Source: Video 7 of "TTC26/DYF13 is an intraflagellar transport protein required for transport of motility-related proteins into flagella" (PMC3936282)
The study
The authors ask what the protein TTC26 (called DYF13 in the alga Chlamydomonas) does in cilia and flagella, using cultured mouse cells, zebrafish embryos and Chlamydomonas. TTC26 was picked as a candidate from a proteomic survey of mouse primary cilia.

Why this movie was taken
To look at the behaviour of TTC26 in a living mammalian cilium. Mouse IMCD3 cells (kidney collecting duct line) stably express mouse TTC26 tagged with GFP; no other treatment is described apart from serum-free medium the day before imaging, to promote cilia. Single panel, one cilium, one channel shown in grey: bright means TTC26-GFP. Total internal reflection fluorescence (TIRF) microscopy, 100x objective, 10 frames per second for 1 min, played at 2x speed. The labels "Tip" (upper end) and "Base" (lower end) appear in the first frame; the authors assigned the ends from the position of the nucleus. No scale bar or clock is seen in the two frames checked.

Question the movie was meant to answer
How is TTC26-GFP distributed along the cilium, and does the signal change position over time, and if so how?

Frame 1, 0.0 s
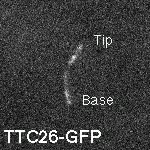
The primary cilium is a single, non-beating antenna on a kidney collecting duct cell: a microtubule axoneme grows from a basal body and is wrapped in its own membrane. Cilia make no protein of their own, so parts arrive by intraflagellar transport (IFT). In other work, kinesin-2 carries multi-protein IFT trains along the axoneme to the tip, where they are remodelled, and dynein-2 brings them back, typically at some tenths of a micrometre per second or faster in mammalian cells. TTC26 consists largely of TPR repeats, which usually bind other proteins, and other work places it in the IFT-B complex. The movie tests whether it behaves like that: a train component should travel as discrete spots both ways, whereas a fixed axonemal protein should stay put and a freely diffusing one should look smooth.

At this moment TTC26-GFP occupies most of the cilium's length, but unevenly. It is most concentrated in a patch a little below the tip, with weaker accumulations at the tip itself and along the stretch near the base, and little in between. Such clusters are probably groups of trains, but one frame cannot show movement. Because TIRF excites only close to the coverslip, the faint middle could also be a segment arching away from the glass.

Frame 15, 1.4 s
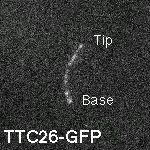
TTC26-GFP is being redistributed along a cilium that itself holds still, as expected for cargo or machinery on moving trains rather than a fixed part of the axoneme. The dense patch below the tip creeps baseward over the first second by roughly a tenth of the cilium's length, then loses intensity and breaks into a string of weaker spots. This drift is probably retrograde, dynein-2-driven transport. The breakup may mean that the patch held several trains that separated, perhaps with some heading tipward, but overlapping spots in this noise prevent a firm assignment.

Over the last half second, the previously faint middle gains discrete spots, and TTC26 near the base resolves into two clusters, with the tip still occupied. A middle that fills while the cilium keeps its shape makes the earlier idea of a segment arching off the glass less likely; it was probably just sparsely loaded. Anterograde movement is not yet clear.

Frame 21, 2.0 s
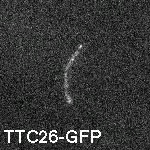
TTC26-GFP keeps shifting along a cilium that holds its shape, and its distribution becomes more continuous. A sparsely loaded stretch just tipward of mid-cilium persists for about the first 0.3 s, then fills, leaving a nearly unbroken line of TTC26 by 2.0 s. The string of spots above this gap seems to extend baseward into it, which would fit further retrograde transport by dynein-2, but signal could also be entering from the middle, so the direction is only probable.

Near the base, the more distal of the two TTC26 clusters fades as a separate spot, while the one at the base persists. Its material may have joined the basal pool or moved tipward in smaller amounts; no spot can be followed far enough to decide. TTC26 remains at the tip, where its intensity rises and falls between frames, so the bright tip now is not evidence of a train arriving. Anterograde transport is still unproven.

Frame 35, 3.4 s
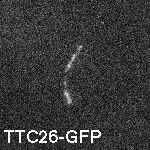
TTC26-GFP is again sorted into separate pools, so the nearly unbroken line at 2.0 s was a passing state rather than a stable coat on the axoneme. In the distal third, TTC26 gathers into a dense patch by 2.5 s and holds its place until about 3.1 s. It then divides. By 3.4 s one part lies about a twentieth of the cilium's length closer to mid-cilium, probably starting back on dynein-2-driven trains after a pause, while a second cluster of similar strength has appeared closer to the tip. That second part may be a kinesin-2-driven train leaving the same place, or one that was hidden in the patch, but it has moved too little to settle the direction.

Below mid-cilium, a spot present at 2.2 s and a cluster nearer the base at 2.5 s are probably not the same train: both can be seen at 2.4 s, and one spot would have had to cover about a seventh of the cilium's length in 0.3 s. The cluster nearer the base then stays in place and brightens as the middle thins. Retrograde trains reaching the base would explain this, but so would new trains being loaded there for the trip out.

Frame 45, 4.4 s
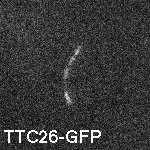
TTC26-GFP makes a steady baseward advance from the distal third to the bend, the pattern expected of a retrograde train on dynein-2. The leading part of the patch that divided near 3.2 s moves through almost every step from 3.4 to 4.2 s, covering about an eighth of the cilium's length, and then rests at the bend until 4.4 s. Its partner nearer the tip hardly moves before it loses its identity among other spots at about 3.9 s, so anterograde transport is not yet shown. Below the bend, TTC26 is too faint to tell whether anything is travelling out to meet the advancing train. A bright bend makes a lift off the glass a poor explanation for the earlier dimming of the middle.

The separate tip spot disappears by about 3.9 s, and TTC26 is brighter just below the tip by 4.4 s, perhaps because material is leaving on retrograde trains. The cluster just distal to the base slides baseward and merges with the basal pool between about 3.8 and 4.2 s, which favours retrograde delivery, while the pool itself persists and may be a docking or loading site.

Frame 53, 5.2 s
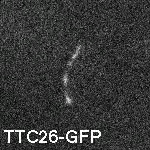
TTC26-GFP at the bend resumes its baseward run after a brief pause, as expected of dynein-2-driven retrograde trains. The patch's centre advances by about a tenth of the cilium's length, in two steps at about 4.5 and 5.0 s, and by 5.2 s lies below the bend. Since leaving the distal third just after 3 s it has covered more than a quarter of the cilium. A gap opens behind it by 4.9 s, so TTC26 is leaving the bend rather than accumulating on a fixed structure there.

As the patch moves, TTC26 faintly bridges it to the base, then that stretch thins by 4.9 s and the basal pool contracts toward the base. Trains may have split off and reached the base, but small outbound trains joining the patch from below could also shift its centre.

The distal row remains separate, with its brightest part drifting slightly baseward. The cilium holds its shape, so these look like changes in loading along the axoneme.

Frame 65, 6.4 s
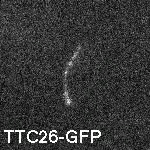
TTC26-GFP below the bend now divides and travels both ways, the first good evidence in this cilium that it rides anterograde as well as retrograde trains. From 5.2 s the distal part moves tipward through the bend and on into the stretch above it, covering about a quarter of the cilium's length by 6.4 s, or roughly a fifth of the length per second, probably on kinesin-2. Its identity is least certain near 5.8 s, when TTC26 is nearly continuous along the axoneme, but the spots before and after that moment fall on one line, so a single outbound train is the simplest reading.

The proximal part continues the earlier retrograde run. It separates below the bend by 5.3 s, forms a cluster just distal to the basal pool by 5.9 s and edges further baseward by 6.4 s, probably on dynein-2, while the pool itself persists.

The patch that stalled below the bend therefore probably held trains of both directions. Whether the outbound train turned round there, or came up from the base and crossed an inbound one unresolved, cannot be told, because no clear tipward track is visible below the patch. Some TTC26 stays at the bend behind the outbound train.

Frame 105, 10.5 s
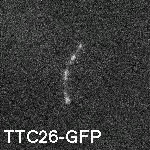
TTC26-GFP completes an outbound run to the tip while other material travels back, as expected of IFT trains passing each other. The train that left the region below the bend at about 5.2 s continues through the dense patch in the distal third at about 7.1 s and emerges beyond it, and TTC26 reappears at the tip by about 8.4 s. Altogether this is more than half of the cilium's length in just over three seconds, probably on kinesin-2. Where the train overlaps the patch, the two cannot be told apart.

The brightest part of the patch goes the other way, advancing baseward through 7.8, 8.5 and 9.2 s by roughly an eighth of the cilium's length, probably on dynein-2. It slows above the bend, a faint line then crosses the bend by about 10.4 s, and by 10.5 s TTC26 is concentrated there with a sparse stretch behind it, so material has probably crossed.

From about 9.2 s a further spot leaves the tip region and moves baseward by about a seventh of the cilium's length, forming the distal cluster present at 10.5 s. The tip may thus have loaded a return train about a second after TTC26 arrived, although the same molecules need not be involved. The basal pool persists throughout.

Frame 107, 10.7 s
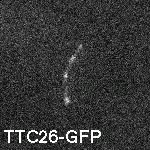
TTC26-GFP keeps much the same arrangement over this brief interval: a tip signal, a distal cluster, a patch just below the bend and the basal pool. This is expected even if all the trains are moving, because at the 0.4 to 0.45 micrometres per second measured for IFT proteins in other IMCD3 cilia [PMC4171540] a train would cover less than 0.1 micrometre in this time, below the resolution of the microscope. The persistence of each cluster from frame to frame supports their being real protein assemblies rather than noise.

The patch below the bend contracts from a short streak into a compact spot, with its centre at most slightly nearer the base. Trains may be bunching there, but the shift is too small to count as transport. The distal cluster shifts very slightly baseward and faint TTC26 now links it toward the bend, consistent with its retrograde drift so far. Intensity changes at the base look like flicker, not loading or release.

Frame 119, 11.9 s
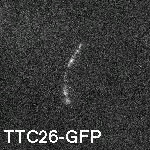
TTC26-GFP below the bend leaves its compact cluster and spreads mainly toward the base, continuing the baseward flow expected of dynein-2-driven trains. The cluster holds its place to 10.9 s, then by 11.1 to 11.3 s thins into a faint line reaching toward the basal pool, so the bunching was brief. By 11.9 s mid-cilium is sparse and TTC26 is concentrated just distal to the base, about a quarter of the cilium's length from the old cluster. Retrograde delivery fits, but because the basal pool dims as this new cluster appears, trains setting out from the base could contribute.

The distal cluster moves baseward by about a tenth of the cilium's length through 11.3 s, supporting a retrograde train, and then halts above the bend. As it arrives, a second, fainter streak rises from the bend toward it between about 11.0 and 11.5 s. That could be a small outbound train on kinesin-2 reaching the same place, but it is too dim to be sure. From 11.6 s the brightest part of the cluster begins to edge tipward. The tip remains occupied.

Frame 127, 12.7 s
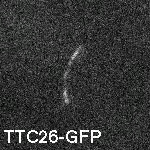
TTC26-GFP makes another clear tipward run, the behaviour expected of an anterograde IFT train, probably pulled by kinesin-2. The distal cluster that had halted above the bend advances through nearly every step from 12.0 to 12.6 s, covering about an eighth of the cilium's length, then stretches toward the tip without clearly reaching it. The pace, about a fifth of the cilium's length per second, matches the outbound run between 5.2 and 6.4 s, so the two are probably the same process. The faint streak that rose from the bend before 11.5 s lies on the same line, which favours an outbound train passing through the cluster over a retrograde train that reversed, although the streak is too weak to exclude reversal.

The cluster just distal to the base behaves differently: it compacts by 12.2 to 12.3 s and stays put, perhaps held near a loading or unloading site. Faint TTC26 at the bend spreads into a thin link with the distal cluster, so its direction is unclear.

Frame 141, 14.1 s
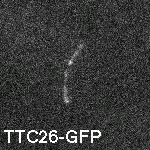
TTC26-GFP in the distal cilium reverses direction, switching from the tipward run to a clear baseward one, probably on dynein-2. The distal cluster edges a little further tipward until 12.9 s. Its brightest part then moves back by somewhat under a fifth of the cilium's length, reaching just above the bend by 13.9 s, where it compacts and pauses. A distinct tip signal emerges by 13.2 s and persists, so part of the outbound material may have reached the tip. The returning material need not be the same train: it could be one that turned short of the tip, or a retrograde train that passed the outbound one unresolved.

TTC26 at the bend compacts at 12.9 s, then seems to shift baseward and stretch into a line to the base. The cluster near the base merges toward the basal pool by 13.2 s, and signal reappears distal to it at 13.4 s. That could be retrograde arrival or a new outbound departure. A faint bend spot returns by 13.9 s, its origin unclear.

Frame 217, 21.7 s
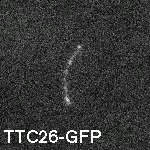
TTC26-GFP moves in both directions along the cilium at once, as expected of anterograde and retrograde IFT trains sharing one axoneme. A cluster waits just above the bend until about 15.7 s, then runs tipward without a visible stop and reaches the tip at about 17.6 s, covering about a third of the cilium's length in two seconds, probably on kinesin-2. Meanwhile a spot at the bend travels the other way from about 15 s. It lies below the bend at 16.5 s and, after a dim stretch, TTC26 gathers just distal to the base by 17.6 s, which fits a retrograde train on dynein-2.

A second outbound run starts at the bend at about 16.8 s, merges with a cluster above the bend near 18.1 s and carries on into the distal third by 19.6 s. From about 20 s the brightest distal signal drifts slowly back, to just above the bend by 21.6 s.

TTC26 gathers just above the bend again and again, at 14.1, 15.4, 17.9 and 21.7 s, partly because trains pause there and partly because opposing trains cross. The tip stays occupied, perhaps because TTC26 waits there during train remodelling. Near the base, the pool persists while its distal edge extends at 17.9 and 20.6 s and draws in between, through departures, arrivals or both.

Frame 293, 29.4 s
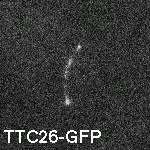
TTC26-GFP makes a continuous return from the distal third to the base, the clearest retrograde run of this interval and probably driven by dynein-2. The strongest patch lies just above the bend at 23.2 s, crosses it from about 24.2 s, is clearly below it by 25.6 s and joins the basal segment at about 27 s. That is roughly half the cilium's length in three seconds, at about a seventh of the length per second. The basal pool then brightens and compacts by 28 to 29 s, which fits delivery, though fresh loading from the cell body could add to it.

As this train starts back, a fainter streak leaves the same place above the bend at about 23.8 s and climbs toward the tip, arriving by about 25.6 s, probably on kinesin-2. The tip brightens strongly by 26.8 s, after this and perhaps a following train, so anterograde arrival is a reasonable cause.

A second retrograde train can be followed more weakly, from the distal third at 26.4 s to just below the bend at 28.8 s. Another leaves the tip region at about 28.2 s and lies above the bend now, so a well-loaded tip is sending TTC26 back.

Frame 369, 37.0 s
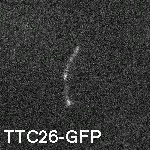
TTC26-GFP completes a return from near the tip to the base while two outbound runs pass it, so both arms of IFT are visible here. The retrograde train lies above the bend at 30.0 s, close to it at 30.8 s, below it by 32.0 s and just distal to the base by 33.2 s, merging with the basal pool at about 34 s. It covers about half the cilium's length at roughly an eighth of the length per second, probably on dynein-2.

Near 30.5 s it meets a spot that has moved tipward from the bend since 30.0 s. They most simply cross, because TTC26 then builds up above the bend, drifts slowly tipward through 32.4 s and disperses toward the tip by 33.4 s. The dense cluster there is therefore probably outbound material, not a later return train.

A second outbound train starts just below the bend at 34.0 s and reaches the upper distal third by 36.4 s, nearly half the cilium's length, probably on kinesin-2. It is dimmer, but each step lies on one line. A weak retrograde spot leaves the same place for the base. TTC26 gathers at the bend again by 36.8 s, and the tip, which dims after 30 s, partly refills, so its pool also turns over; bleaching alone would not restore it.

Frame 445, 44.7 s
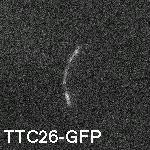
TTC26-GFP runs outward in three places before a return train reaches the base, so anterograde transport, probably on kinesin-2, dominates much of this interval. Between about 37 and 39 s a distal cluster drifts baseward, and TTC26 lingers at the bend. From 39 s a cluster leaves the distal third and reaches the tip by about 40.8 s. The spot at the bend also moves tipward, slowly at first, and becomes the compact bright spot above the bend at 40.9 s, about a fifth of the cilium's length from where it began.

Direction then changes at this point. TTC26 shifts baseward from above the bend to the bend by 42.0 s, and weaker spots continue below it at 42.8 and 43.6 s to a bright cluster just distal to the base by 44.4 s, which fits a retrograde train on dynein-2. A spot coming down from the distal third had converged on this place by 40 s, so two trains crossing explains the change as well as one train reversing.

A third outbound run leaves the bend at about 42.0 s, passes through a cluster in the distal third near 43.6 s and approaches the tip by 44.7 s, nearly half the cilium's length. Some TTC26 remains at the bend, again suggesting that trains slow there.

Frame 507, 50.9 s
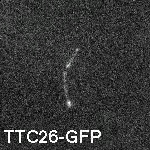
TTC26-GFP near the base contracts into a compact pool, which favours retrograde arrival over outbound loading. Its strongest signal lay just distal to the base at 44.7 s; that stretch empties by about 46 s, and the pool at the base brightens steadily until about 50 s. Trains may be held there for unloading or reuse, although fresh protein from the cell body could also add to the pool.

Distally, the outbound train finishes its run, and TTC26 is concentrated at the tip from 45.2 s, probably delivered by kinesin-2. It stays there for more than two seconds. From about 47.8 s part of it moves slowly back from the tip, by about a tenth of the cilium's length by 49.9 s, which fits material leaving on a retrograde train after a pause for remodelling. A separate cluster in the distal third creeps baseward over the same time.

TTC26 holds at the bend through about 47 s, then thins, with only faint spots below it. A new spot at the bend from 49 s moves below it by 50.8 s, probably on dynein-2. The cluster just above the bend now was preceded by spots closer to the tip from 50.2 s, so it probably arrived by retrograde transport.

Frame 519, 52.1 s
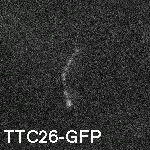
TTC26-GFP in the cluster above the bend separates into two parts that move in opposite directions, as expected if anterograde and retrograde trains leave the same place. The cluster holds until about 51.4 s. One part then edges baseward, closing the gap toward the bend, while the other lies nearer the tip by 52.1 s. Each has moved by only somewhat under a tenth of the cilium's length, so two trains parting, a crossing or a reversal cannot be told apart. Signal at the bend itself shifts slightly baseward, and by 52.1 s an uneven line of TTC26 joins the two regions.

Below the bend, a spot condenses out of a faint line by 51.1 s and drifts toward the base by about a twentieth of the cilium's length, probably on dynein-2 but slower than the earlier return runs. It may continue the spot that left the bend before 50.8 s. It has not reached the basal pool, so delivery is not shown, and that pool stays in place, as expected of a longer-lived store or docking site. The tip signal weakens, either because TTC26 leaves or because the tip tilts off the glass.

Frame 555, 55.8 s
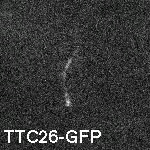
TTC26-GFP near the base appears to complete the weak return left undecided at 52.1 s, which supports delivery by retrograde trains, probably on dynein-2. The spot below the bend lies closer to the base by 52.8 s. At 53.2 s TTC26 is suddenly concentrated farther up the axoneme again, perhaps a small outbound train or another spot coming into view, and from there it moves steadily baseward into the pool by 55.2 s. The pool becomes compact and bright while the stretch below the bend thins, which favours arrival.

Distally, TTC26 holds in a cluster through 53.4 s, and its strongest signal then lies about a tenth of the cilium's length closer to the bend by 54.8 to 55.2 s. This looks retrograde, but a spot at the bend drifts tipward from about 53.0 to 53.8 s and could be part of what gathers there, so trains of both directions probably meet above the bend. The gathering does not last: by 55.6 s the brightest part is back in the distal third. The tip signal keeps falling, to about half its level at 50 s, so this is more than flicker; TTC26 may be leaving without replacement, or the tip may be tilting away from the glass.

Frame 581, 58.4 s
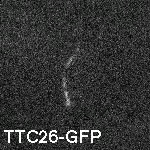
TTC26-GFP crosses the bend in what look like two successive baseward waves, probably retrograde trains on dynein-2. The leading spot, already at the bend, edges baseward through 56.7 s. It then probably continues as fainter spots below the bend and merges with the extended basal segment by 58.4 s, about a third of the cilium's length in all, although it is too dim at 57.1 s for its identity to be certain. Behind it, the cluster above the bend spreads, TTC26 condenses into a compact spot at the bend by 57.2 to 57.5 s, and this moves baseward by about an eighth of the cilium's length by 58.4 s, leaving a gap behind it. This second wave is the more secure of the two. Outbound loading could still add to the lengthening basal signal, because the pool at the base dims as it lengthens.

Distally, the tip stays weakly labelled throughout, with only brief flickers, so the loss seen by 55.8 s is lasting rather than refilled. A new distal cluster forms by about 57 s and shifts very slightly toward the bend, too little to show that it is a third retrograde wave.

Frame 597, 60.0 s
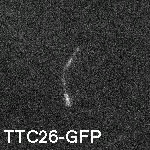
TTC26-GFP from the second wave across the bend probably reaches the basal segment, as expected of trains returning on dynein-2. The spot below the bend joins it by 58.9 to 59.2 s, and the segment's distal edge then retreats baseward by about a tenth of the cilium's length. The brightest TTC26 now lies just distal to the base, while the base itself is about a third dimmer than at 55.2 s. Arrival is the simplest cause of the bright stretch, but material leaving the base pool may add to it. Faint TTC26 reappears between this stretch and the bend from 59.5 s, either another small return or a new departure.

A third wave is not established: the distal cluster thins and condenses again only slightly closer to the bend, while the tip remains weak.

Over the minute, then, TTC26 has kept a lasting basal pool and a fluctuating tip pool, joined by clusters that move along the axoneme in both directions, often at the same time. Outbound runs from near the bend to the tip and returns toward the base are about equally common, each at roughly a tenth to a fifth of the cilium's length per second. Together they support TTC26 riding IFT trains rather than being fixed to the axoneme.

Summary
A primary cilium depends on intraflagellar transport (IFT): in other work, kinesin-2 carries protein trains to the tip and dynein-2 returns them, both at about 0.4 to 0.45 micrometres per second in IMCD3 cilia [PMC4171540]. TTC26-GFP behaves here as expected of a train component. While this cilium largely kept its shape, TTC26 formed clusters that travelled both ways between a lasting basal pool and a fluctuating tip pool. A patch left the distal third at about 3 s and ran baseward to below the bend by 5.1 s. From there one part continued toward the base and another ran outward to the tip by 8.4 s. Further outbound runs followed (12.0 to 12.6, 15.7 to 17.6, 16.8 to 19.6, 34.0 to 36.4, 39 to 40.9 and 42.0 to 45.2 s). Return runs reached the base or just short of it at about 27, 34 and 44.4 s, and another crossed from the bend at 57.4 s into the basal segment by 59.2 s. Late in the movie the tip signal fell to about half its level at 50 s and did not recover.

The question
TTC26-GFP lies along most of the cilium, unevenly: a persistent pool at the base, a variable signal at the tip, and clusters between, most often just above the bend and at it. The signal changes position in both directions, about equally. Baseward (3.1 to 5.1, 23 to 27, 28.2 to 34, 57.4 to 59 s) and tipward runs (5.2 to 8.4, 15.7 to 17.6, 42.0 to 45.2 s) both cover a third or more of the cilium, at roughly a tenth to a fifth of its length per second. The established IFT-B protein IFT88-GFP, filmed the same way in another cilium, shows the same two-way streaks. The movie therefore answers distribution, mobility and direction clearly. Speed in micrometres stays open because there is no scale bar, single trains are often lost where they overlap, and the motors and binding to IFT-B are not shown.

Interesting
1. TTC26 repeatedly gathers at the bend or just above it (14.8 to 15.7, 30 to 32.4, 37 to 39, 45.4 to 47 s), and several runs start or stop there. Trains may slow where the axoneme curves or changes structure, though crossing trains and height above the glass also raise brightness. Moderately sure. Kymographs from many straight and bent cilia, with a membrane marker as a height control, would test it.

2. The basal pool persists while its distal edge extends and retracts (44.7 to 47.8 s, 58.4 to 60.0 s), and it brightens after returns arrive (27 to 30 s, 45 to 50 s). It may hold returning trains for unloading or reuse. Persistence is fairly certain, reuse a guess: in IMCD3 cells the IFT-B protein IFT88 is continuously supplied to the base from the cell body [PMC5451262]. Bleaching the base, or photoactivating TTC26 distally, would separate arrival from fresh loading.

3. Inbound and outbound tracks meet partway along the cilium (5.2, 11.5, 30.5, 41 and 51.4 s). Trains might reverse before reaching an end, but trains crossing on different microtubule tracks would look the same, and some meetings, such as that at 30.5 s, look more like crossings. Low confidence in reversal. Sparse photoactivation of TTC26, imaged alongside dynein-2, could distinguish these.

